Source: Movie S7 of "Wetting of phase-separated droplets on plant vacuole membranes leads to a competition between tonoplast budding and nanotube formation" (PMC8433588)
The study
The authors image living Arabidopsis thaliana embryos to ask how single vacuoles are remodelled into multiple protein storage vacuoles during seed maturation, and what physical state the material inside the vacuole has. They combine this with theory and with artificial vesicles.

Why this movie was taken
It belongs to a set of tests using 1,6-hexanediol, a chemical commonly used to probe weak interactions that hold some cellular assemblies together. A living embryo was exposed to 4 % 1,6-hexanediol for 5 min, then the chemical was washed out. Confocal live imaging, one panel. Green marks the tonoplast (vacuolar membrane) and magenta the vacuole lumen. In the paper the membrane marker is GFP-TPK1 and the lumen is shown by neutral red or the storage protein 2S1-GFP; the legend does not name the labels for this movie, but GFP-TPK1 with neutral red is likely. Field of view 20 µm x 21 µm. One second of movie is 7 s of real time; no clock is printed.

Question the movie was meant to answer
What happens to the vacuole contents and the tonoplast when hexanediol is removed?

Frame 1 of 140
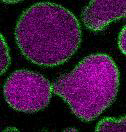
These are vacuoles in living embryo cells, the compartments that fill with storage proteins (mainly 2S albumins and 12S globulins) as an Arabidopsis seed matures. Each is bounded by the tonoplast, marked here probably by GFP-TPK1, a potassium channel. The lumen signal is probably neutral red, a weak base trapped in compartments acidified by proton pumps, so it would report storage protein only indirectly. The dark spaces between are mostly unlabelled cytoplasm, and cell borders cannot be traced. During maturation one large vacuole is remodelled into many storage vacuoles. The test is whether weak interactions among the lumen contents help organise them and shape the membrane: 1,6-hexanediol disrupts many such interactions, although it can also affect membranes and osmotic balance, and its washout should show what recovers.

At the start, lumen contents look well mixed: each profile is filled almost to its tonoplast, without distinct droplets, as expected if hexanediol has dispersed any assemblies. One profile, about 10 µm wide, is nearly circular, suggesting a membrane under even tension. Its neighbour is angular and tapers toward a smaller round vacuole, where the tonoplast signal is concentrated. That could be two appressed membranes or a narrow neck; one optical section cannot distinguish them.

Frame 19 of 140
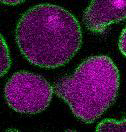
Lumen contents are starting to demix as hexanediol leaves, and vacuoles do so at different times. The vacuole beyond the large round one gains a compact, bright body first. The round vacuole then develops a diffuse patch near one side, which strengthens while the rest of its lumen looks slightly dimmer. This pattern fits phase separation: as weak interactions return, proteins probably gather into a dense phase and deplete the dilute one, with neutral red, if that is the dye, concentrating there. The patch's soft edge could mean a small young droplet, or one formed above or below the section and drifting into focus.

The tapered vacuole and its small neighbour remain uniform, perhaps because of differing composition, pH or residual hexanediol. The round tonoplast stays circular, so condensation has begun without visibly bending it. Between the tapered and small vacuoles, the concentrated membrane signal has faded, suggesting looser contact or a slight focal shift.

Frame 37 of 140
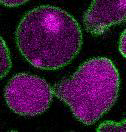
The round vacuole's contents continue to demix, now at two separate sites. The first dense body nearly triples its signal over the first two thirds of the interval, reaching about 2.6 µm, then levels off. Meanwhile a second body, about 1 µm wide, appears at the opposite side against the tonoplast and stays there. The rest of the lumen dims by about a tenth. Two bodies fit independent nucleation in a supersaturated lumen, each probably growing by drawing protein from the dilute phase. The tonoplast keeps its diameter, but near the middle of a sphere this size a focal shift of 1 µm would hardly change it, so droplets could still move into the section.

The second body's position suggests that it adheres to, or wets, the membrane, but the tonoplast remains circular there, so any adhesive pull is too weak to bend it visibly. The tapered vacuole and its small neighbour still lack distinct droplets, although the tapered vacuole's far pole looks faintly enriched by the end. The membrane signal between them has returned, so its earlier fading was probably a focal change, not loosened contact.

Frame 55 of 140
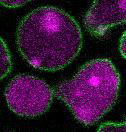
The tapered vacuole has now crossed its own demixing threshold, later than the round one. Its lumen stays almost uniform for the first half of the interval, apart from a faint enrichment at the pole farthest from the round vacuole. Two interior bodies then appear within a frame or two of each other: one becomes compact and bright, about 1.6 µm across, while a fainter one, about 1 µm, forms toward the tapered side. At about the same time a faint patch appears along the outer flank against the tonoplast, and the polar patch strengthens but stays diffuse. The near-simultaneous appearance of several sites favours nucleation in a supersaturated lumen as hexanediol falls, although droplets may also be moving into the section. The main body lies away from the tonoplast here, and the vacuole's outline barely changes.

The small neighbour remains uniform, which argues against free exchange through a wide neck and favours separate lumens, without proving it. The round vacuole keeps both bodies at about the same size and total signal, so their growth has paused, at least in this section.

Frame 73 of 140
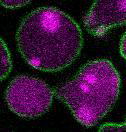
The tapered vacuole's droplets are mobile within a lumen that must still be fluid. Its fainter interior body brightens and, jittering back and forth, ends up closer to the main one, their centre spacing falling from about 3 to 1.7 µm. They remain separate, so no fusion has been seen. This unsteady approach looks more like diffusion or slow lumen flow than steady attraction. The main body dims late, probably because it moves partly out of the section, although it could be losing material to other droplets. The polar patch strengthens but stays in place, perhaps held by the tonoplast. The flank patch also becomes a distinct small body, about 1.3 µm wide, lying against the membrane, so two of the four bodies now sit there.

The round vacuole's large body resumes growth, gaining about a quarter in signal while its tonoplast brightness hardly changes, which argues against refocusing. Its small body also brightens and stays at the membrane, consistent with adhesion. The lumens of both demixing vacuoles darken more than that of the uniform small neighbour, so bleaching alone does not explain the loss; protein is probably leaving their dilute phases. Neither tonoplast visibly bends at its droplets.

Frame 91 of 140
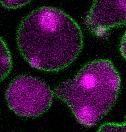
The two interior droplets of the tapered vacuole have most likely fused, which is good evidence that the dense phase is liquid. Early in the interval the two bodies are replaced by one from one frame to the next. It is already nearly round and about 2 µm wide, close to the 1.9 µm expected from adding the volumes of the two parents (about 1.6 and 1.3 µm). Loss of one droplet from the section would not explain that. It then reaches 2.3 µm, through continued protein uptake or better focus, and measures about 2.1 µm by the end. Surface tension probably drives the merger and rounding, since one sphere has less interface than two. The merged droplet stays off the tonoplast.

The polar body brightens and then fades slightly, keeping a width near 2.5 µm at the tonoplast. The small flank body persists against the membrane too, so both are consistent with wetting.

In the round vacuole, the small membrane-associated body dims late, but the large body and the tonoplast dim together with it. A shared focal change therefore explains this better than dissolution feeding the larger droplet (Ostwald ripening). The small neighbour remains uniform.

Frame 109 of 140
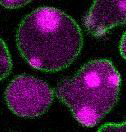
The tapered vacuole's contents are still demixing at its tonoplast. Its small flank body, already lying against the membrane, intensifies after the middle of the interval and becomes a droplet about 1.6 µm wide that bulges into the lumen. The polar body becomes broader and denser, reaching about 2.8 µm and filling the pole. The surrounding lumen dims modestly before the last few frames, as expected if protein moves from the dilute to the dense phase. Broad contact at both sites strengthens the case for wetting. The fused interior droplet remains single and round and drifts about 1 µm toward the flank droplet without touching it.

The final brightening is mostly a change of focal plane. Within about three frames the tonoplasts brighten along with every central dense body, and the round vacuole's large body jumps from about 2.9 to 3.4 µm, gaining half its signal again while its lumen does not darken. This is too sudden and too widely shared to be condensation alone, so sizes before and after it are not directly comparable.

The droplet-bearing tonoplasts show no clear new bending, and the small neighbour remains nearly uniform.

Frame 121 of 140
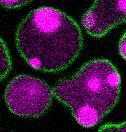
The optical section is still moving through these vacuoles, so new bodies and growing widths need caution. Tonoplasts keep brightening, and in the lobed vacuole at the margin one small body fades while another comes up in a side lobe. In the small neighbour a faint, soft-edged patch appears and persists during this shift. It shows that this vacuole also holds, or is gaining, a dense body, but not when it formed. Its lumen away from the patch is still bright, which favours limited demixing and a lumen separate from the tapered vacuole's.

In the tapered vacuole, the flank droplet measures nearly 2 µm and the polar body becomes rounder and sharper, about 3.1 µm. The tonoplast follows the polar body's outer surface and turns slightly inward where its edge meets the dilute lumen. This could be early bending by wetting, with interfacial tension pulling on the membrane along the contact line, but the pole was already narrow and the focus has changed, so the evidence is weak. The fused interior droplet drifts, then shrinks and dims slightly at the end, so it has more likely moved partly out of the section than dissolved.

The round vacuole's large body widens to about 4 µm against the tonoplast, whose outline stays circular. Its lumen does not darken meanwhile, so refocusing probably explains much of this.

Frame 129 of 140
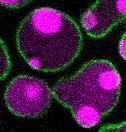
The tapered vacuole's dense phase behaves as a liquid again: the interior droplet has most likely fused with the flank droplet at the tonoplast. The interior droplet brightened again early, supporting my reading that it had only left focus, then moved until the two appeared to touch. They stayed distinct for several frames, perhaps because they lay at different depths or a thin film of dilute lumen still separated them. They then became one rounded body about 3 µm wide from one frame to the next. Droplets of about 2 and 2.4 µm would give a sphere near 2.8 µm, so fusion explains most of the size. The product keeps the flank's membrane contact, consistent with wetting.

The small neighbour's patch grows brighter and more compact, so it is a real dense body, although tonoplasts are still sharpening and part of the gain is probably focus. The polar body reaches about 3.5 µm, and the tonoplast now curves around it with inward notches at its edges. In the companion movie of hexanediol addition, droplets sit in similar membrane pockets that relax as they dissolve, which supports wetting as the cause of the bend, but here the change is small and coincides with the focal shift. The round vacuole's tonoplast remains nearly circular.

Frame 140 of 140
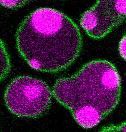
The newly fused flank droplet relaxes on the tonoplast, as a liquid that wets the membrane would. Over the first few frames it shortens from about 3.3 to 2.7 µm across while spreading slightly along the tonoplast, then holds that shape; a small focal shift could add to the change. The membrane behind it does not bulge.

The small neighbour's dense body is now clear, about 2.4 µm wide though still soft-edged. Its remaining lumen is nearly as bright as at the start, whereas the round vacuole's has lost about a third of its signal, so this vacuole has probably demixed less. The tapered vacuole's facing end looks blunter, mostly because its once tilted, blurred membrane has come into focus. The narrow contact remains, so separate lumens are still favoured.

The polar body stays about 3.6 µm wide and its enclosing pocket and notches persist, so this shape is stable. Probably interfacial tension and adhesion hold it against membrane tension. The round vacuole's large body is nearly steady and its outline remains nearly circular. Its small body loses some signal, by shifting out of the section or by slow dissolution.

Overall, washout lets dispersed lumen contents reassemble into liquid-like droplets that wet the tonoplast, with clear bending only locally. Weak interactions are the likeliest cause, although hexanediol's other effects are not excluded.

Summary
Storage vacuoles hold a protein-rich lumen inside the tonoplast. After hexanediol, weak interactions among lumen contents probably recover, and the mixture separates into dense and dilute phases. Neither washout onset nor playback rate is given, so I time events by frame.

At frame 1 the central vacuoles lack distinct droplets. The round vacuole begins demixing by frame 19 and has two bodies by frame 37. The tapered vacuole follows between frames 48 and 55, at two interior sites, its pole and its outer flank. Their lumens lose about a third of their signal by frame 105, while the small neighbour's falls less. From about frame 106 the focal plane shifts: tonoplasts and droplets brighten together, so later growth is partly apparent. The neighbour's dense body appears during this shift (frames 113–140), and its time of formation is unknown.

The dense phase behaves like a liquid. Two interior droplets most likely fuse at frames 73–74, giving the volume expected from both, and the product joins the flank droplet at frames 128–129, then relaxes. Broad membrane contact suggests wetting. By frames 121–140 the tonoplast encloses the polar body with small inward notches, while the round vacuole stays nearly circular.

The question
After hexanediol removal, vacuole contents condense again into liquid-like droplets, several of which settle against the tonoplast. The membrane remains continuous in this section and bends only locally, most convincingly around the polar body.

The movie answers clearly for the contents (frames 1, 37, 55, 91 and 129). For the tonoplast the answer is partial (frames 121–140), because the pole was already narrow, the notches are shallow and focus changed. The companion movie of hexanediol addition, showing other vacuoles, helps: droplets there sit in bulging membrane pockets, and as they dissolve the pockets relax, leaving tapered corners. The reverse is therefore plausible here. Without earlier frames of these vacuoles or a mock washout, the movie cannot show that their original organisation returns or that weak interactions alone are responsible. Hexanediol also impairs kinases and phosphatases in vitro [PMC7948595].

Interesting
1. Demixing order does not follow starting lumen signal: the dimmer round vacuole precedes its brighter neighbours, and the small neighbour ends with its remaining lumen nearly as bright as at the start. Individual pH, composition or hexanediol loss could set the threshold; dye signal may not report protein. Asynchrony is clear between the round and tapered vacuoles, tentative for the neighbour. Test many vacuoles in three dimensions with ratiometric pH imaging and tagged 2S albumin.

2. Dense bodies occupy narrow ends: the tapered pole is faintly enriched by frame 37, and a lobe of another vacuole holds one by frame 121. Such corners may be remnants of pockets made by earlier droplets, as the companion movie suggests, and could favour re-wetting. Confidence is low to moderate. Test by imaging one vacuole before, during and after hexanediol, and with osmotic changes in membrane tension.

3. Droplets seem to wait before fusing but merge fast: the flank pair appears to touch from about frame 123 to 128, then becomes one body in a single frame. A thin film of dilute lumen may have to drain first, or the droplets lay at different depths. Speed of merger is clear; the waiting is tentative. Test with fast volume imaging of many pairs.

